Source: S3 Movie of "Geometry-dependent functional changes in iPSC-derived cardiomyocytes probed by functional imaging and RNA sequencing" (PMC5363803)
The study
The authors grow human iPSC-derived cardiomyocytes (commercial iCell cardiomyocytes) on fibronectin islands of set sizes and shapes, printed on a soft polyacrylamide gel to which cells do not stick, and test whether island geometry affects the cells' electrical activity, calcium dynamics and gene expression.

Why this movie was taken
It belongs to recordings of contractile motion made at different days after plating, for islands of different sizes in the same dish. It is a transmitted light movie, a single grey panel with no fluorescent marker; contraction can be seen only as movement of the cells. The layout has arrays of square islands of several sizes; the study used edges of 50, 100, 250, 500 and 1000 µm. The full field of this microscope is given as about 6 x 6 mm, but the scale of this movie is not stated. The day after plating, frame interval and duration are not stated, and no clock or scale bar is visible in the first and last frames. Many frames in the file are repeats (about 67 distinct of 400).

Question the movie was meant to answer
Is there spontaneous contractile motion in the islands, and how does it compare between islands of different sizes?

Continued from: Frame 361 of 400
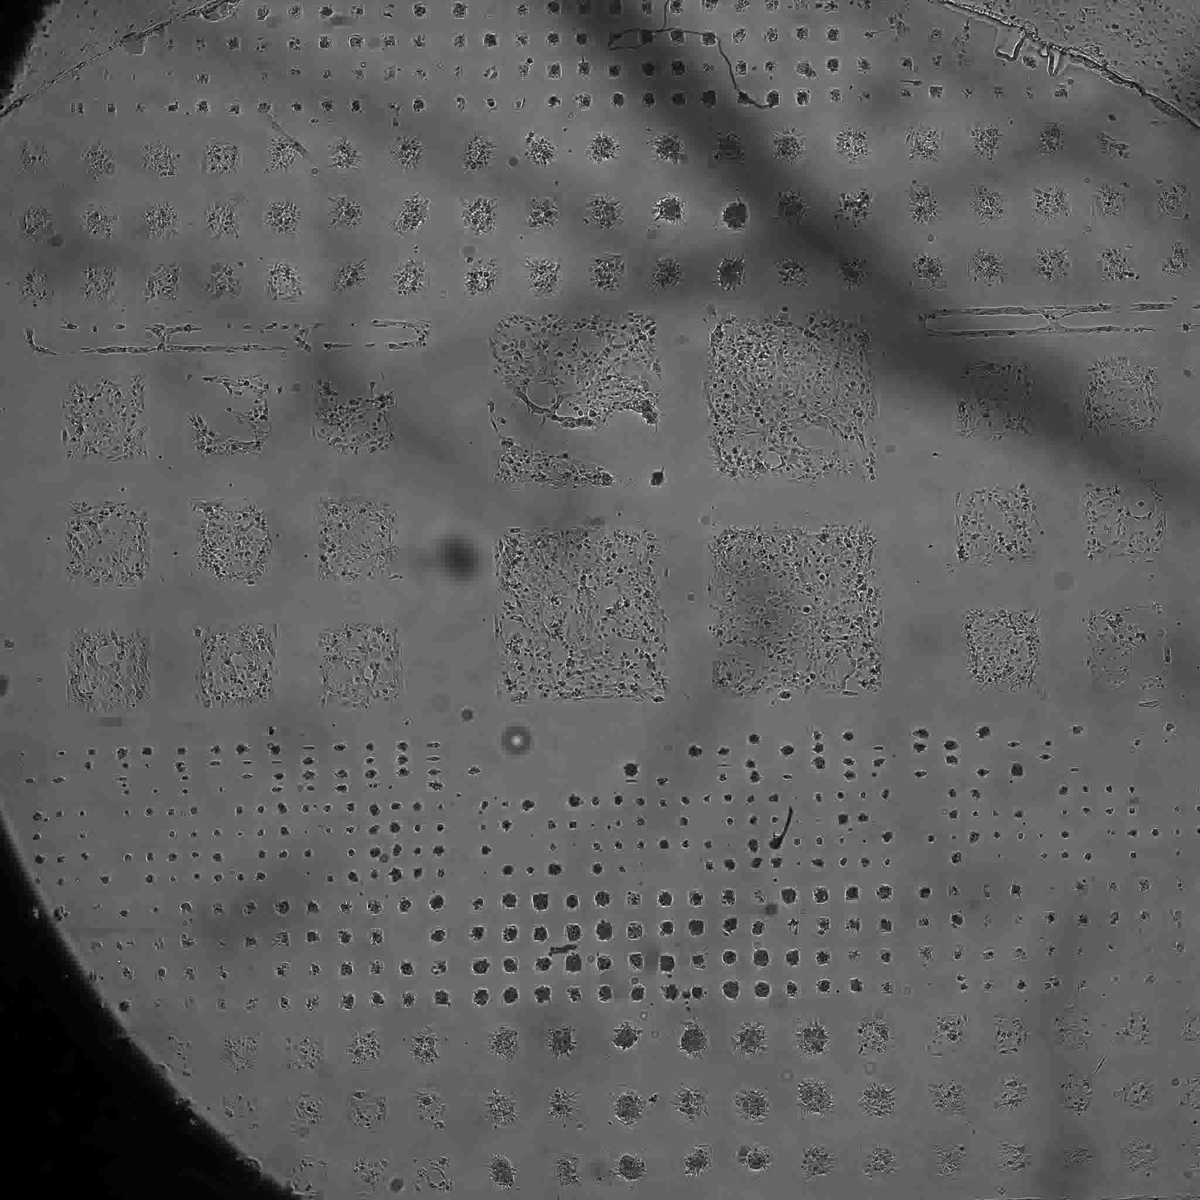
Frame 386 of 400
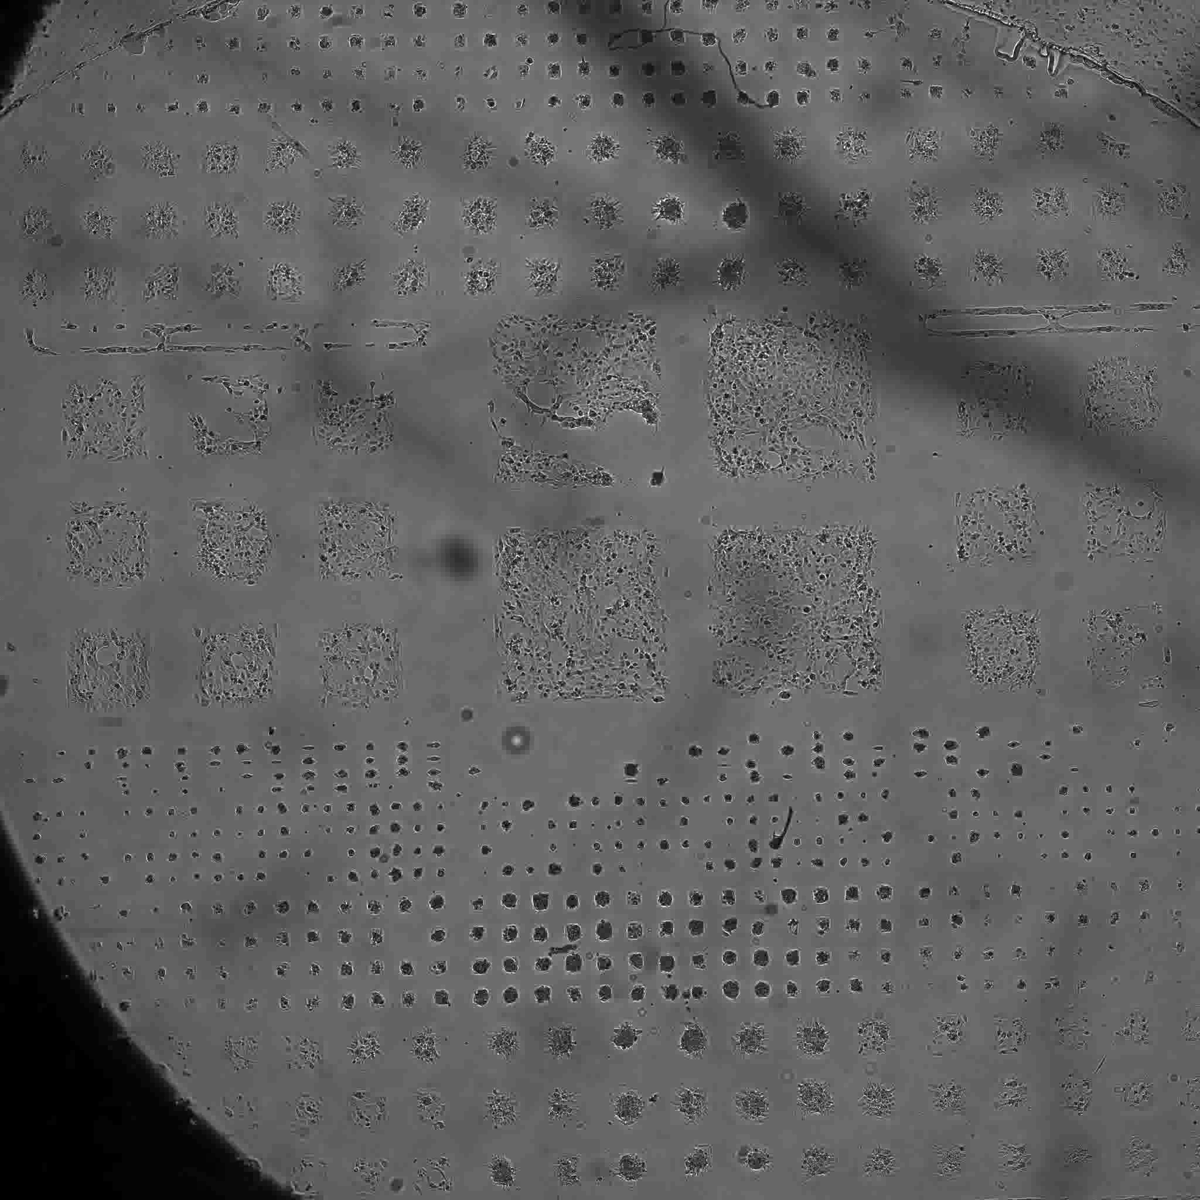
Two neighbouring 1000 µm sheets pass the beat between phases again: one contracts near frame 370 and relaxes around frame 384, just as the other shortens. The first has beaten about every 100 frames and the second about every 96, so the overlap reflects two similar but independent clocks. A 500 µm sheet contracts near frame 383, and about 37 of the 78 measured 250 µm heaps begin a beat.

Regular beats in large sheets mean that these cells have rebuilt gap junctions and organised enough sarcomeres to shorten together. In other work, thawed iPSC-derived cardiomyocytes need days to reach that state, and cooling slows both their pacemaker currents and calcium reuptake. Neither the day after plating nor the temperature is given, so absolute rate cannot be judged, but all islands share the dish and the comparison between sizes is less affected.

The cells beyond the gel's edge show no resolvable beat. They may be non-muscle cells, or held too firmly by a stiffer surface to shorten visibly.

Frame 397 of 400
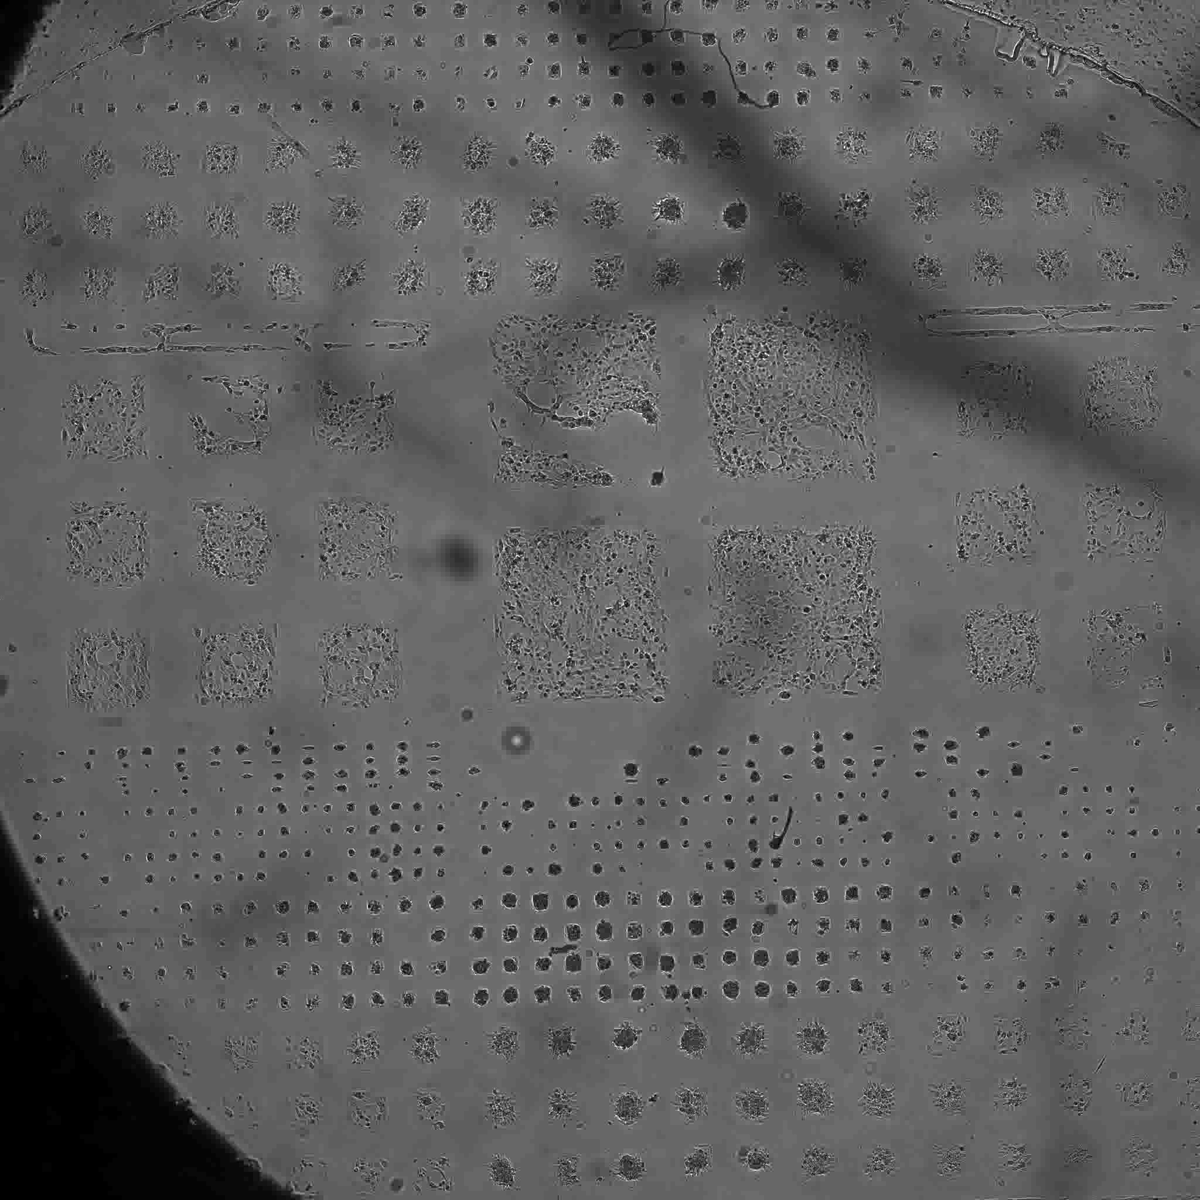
One 1000 µm sheet stays contracted through this interval, while one 500 µm sheet contracts near frame 391 and another relaxes around frame 394. About 16 of the 78 measured 250 µm heaps begin a beat, and others finish theirs.

After every beat that can be followed, the cells return close to where they started. That requires the sarcoplasmic reticulum to retake calcium, the myosin cross-bridges to release, and the stretched gel and cell adhesions to recoil elastically, and it shows that adhesion to the fibronectin survives repeated pulling.

Across the frames so far, spontaneous beating is clear on 250, 500 and 1000 µm islands and in some of the 100 µm clumps. Each island keeps its own time. The 250 µm heaps typically repeat every 40 to 60 frames and the 500 and 1000 µm sheets about every 100, with wide variation among the heaps. The smallest clumps cannot be scored, because any twitch there is near or below what this view resolves.

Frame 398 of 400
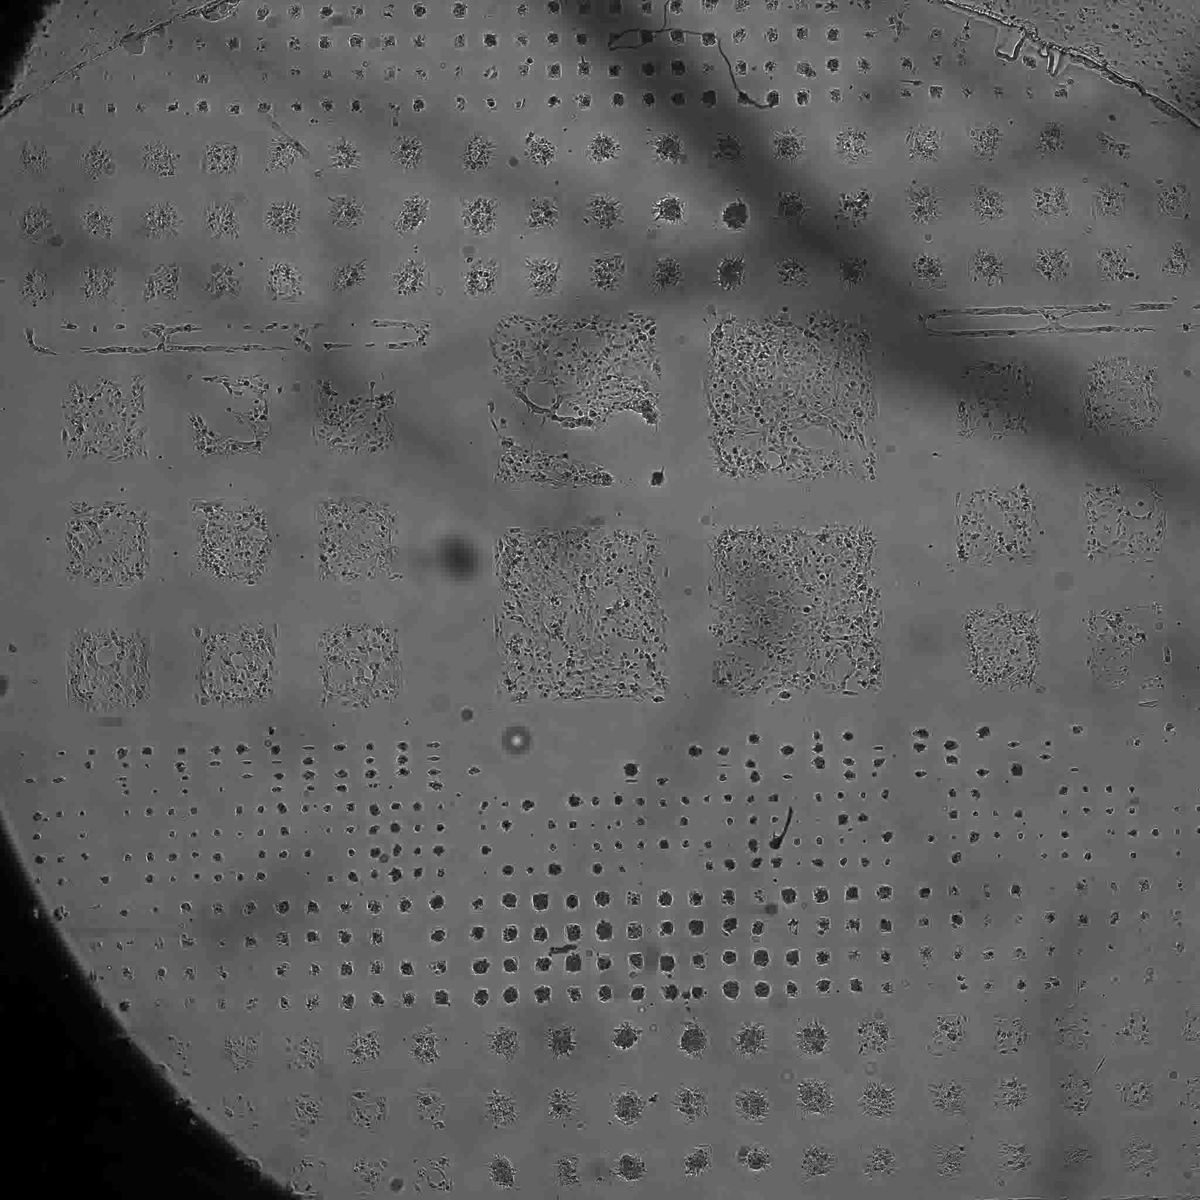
No island starts a new contraction across this single frame step, which is expected because a beat develops over several frames. One 1000 µm sheet and one 500 µm sheet are still held shortened from before, and about 13 of the 78 measured 250 µm heaps are contracted. The torn sheet and the other large sheets are relaxed. A slight change in texture over many islands is compression settling and not movement.

Even one frame therefore samples many phases of the beat at once, as separate pacemakers should produce: some heaps are shortened while others rest beside them. A still frame cannot reveal this by itself, because a contracted heap looks much like a relaxed one, and only comparison with its own resting position shows the difference.

Motion tests contraction, not firing. Cells on the smallest islands could fire and shorten by less than this view resolves, so calcium or voltage recording would be needed to rank those islands with the larger ones.

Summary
The cardiomyocytes attach to fibronectin islands and are excluded from the bare gel, so each island is a separate tissue. In such cells, known from other work, spontaneous depolarisation admits calcium, the sarcoplasmic reticulum releases more, sarcomeres shorten, and gap junctions spread the impulse.

The islands beat throughout the movie. In a beat, cells are drawn inward by about 3 to 4 µm within a few frames, stay shortened for roughly 10 to 14, and slide back. Nearly all the 250 µm heaps, most 500 µm sheets and all four 1000 µm sheets do this. Within a 1000 µm sheet most regions start within two or three frames of one another, so excitation crosses the whole sheet faster than the frames resolve. Separate islands keep their own time, and neighbours are no more in phase than distant ones. In the torn sheet the cord is pulled toward the intact part at each beat, near frames 63, 144, 227 and 315, and the strip across the gap moves with it. Fine detail drops at regular intervals, notably at frame 13, but the bare gel changes too, so that is compression. Elapsed time is unknown, so only frame numbers can be given. No detachment or lasting retraction is seen.

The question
Yes, there is spontaneous contraction, and it differs with island size. The 250 µm heaps typically beat every 40 to 60 frames, ranging from about 32 to 150. The 500 µm sheets beat about every 100 frames (roughly 75 to 120), and the 1000 µm sheets every 80 to 125. The step is therefore between 250 and 500 µm, with overlap, and 500 and 1000 µm are alike. Contraction lasts a similar time on all three sizes, so the pause between beats makes most of the difference. Average shortening falls from about 2% to 0.5% to under 0.2% as islands grow, although the distance moved is similar; these values are rough and probably low. Some of the 100 µm clumps beat clearly, at about 35 to 40 frames, but most cannot be scored, and the 50 µm clumps cannot be ranked because a twitch there is near the limit of detection. Only four 1000 µm sheets are present, and cell density varies, so size is not proved to be the cause.

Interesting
1. Small islands beat faster on average, yet the more packed 250 µm heaps are not clearly faster or slower than sparse ones. A larger tissue might load its pacemaker or average over more cells, or its spread cells might differ from heaped ones. The trend is clear, the cause a guess. Count nuclei, map voltage, and partly block gap junctions on each size.

2. Heaps shorten as a whole, while large sheets move mainly at their edges. Anchorage and opposing pull inside the sheet probably hide contraction there. I am fairly confident of the pattern. Test with traction microscopy, which would show force where there is little movement.

3. The torn sheet's cord and the strip across the gap beat together, so the two parts are probably still joined by cells along the margin. An island with an empty centre also beats at a sheet-like rate. Cutting the bridge by laser while imaging calcium would show whether the two parts then separate into different rhythms.

4. One 500 µm sheet beats early, near frame 240, about 55 frames after its last beat instead of about 80. A second focus is possible but unproven. Longer voltage recordings would show where such beats start.

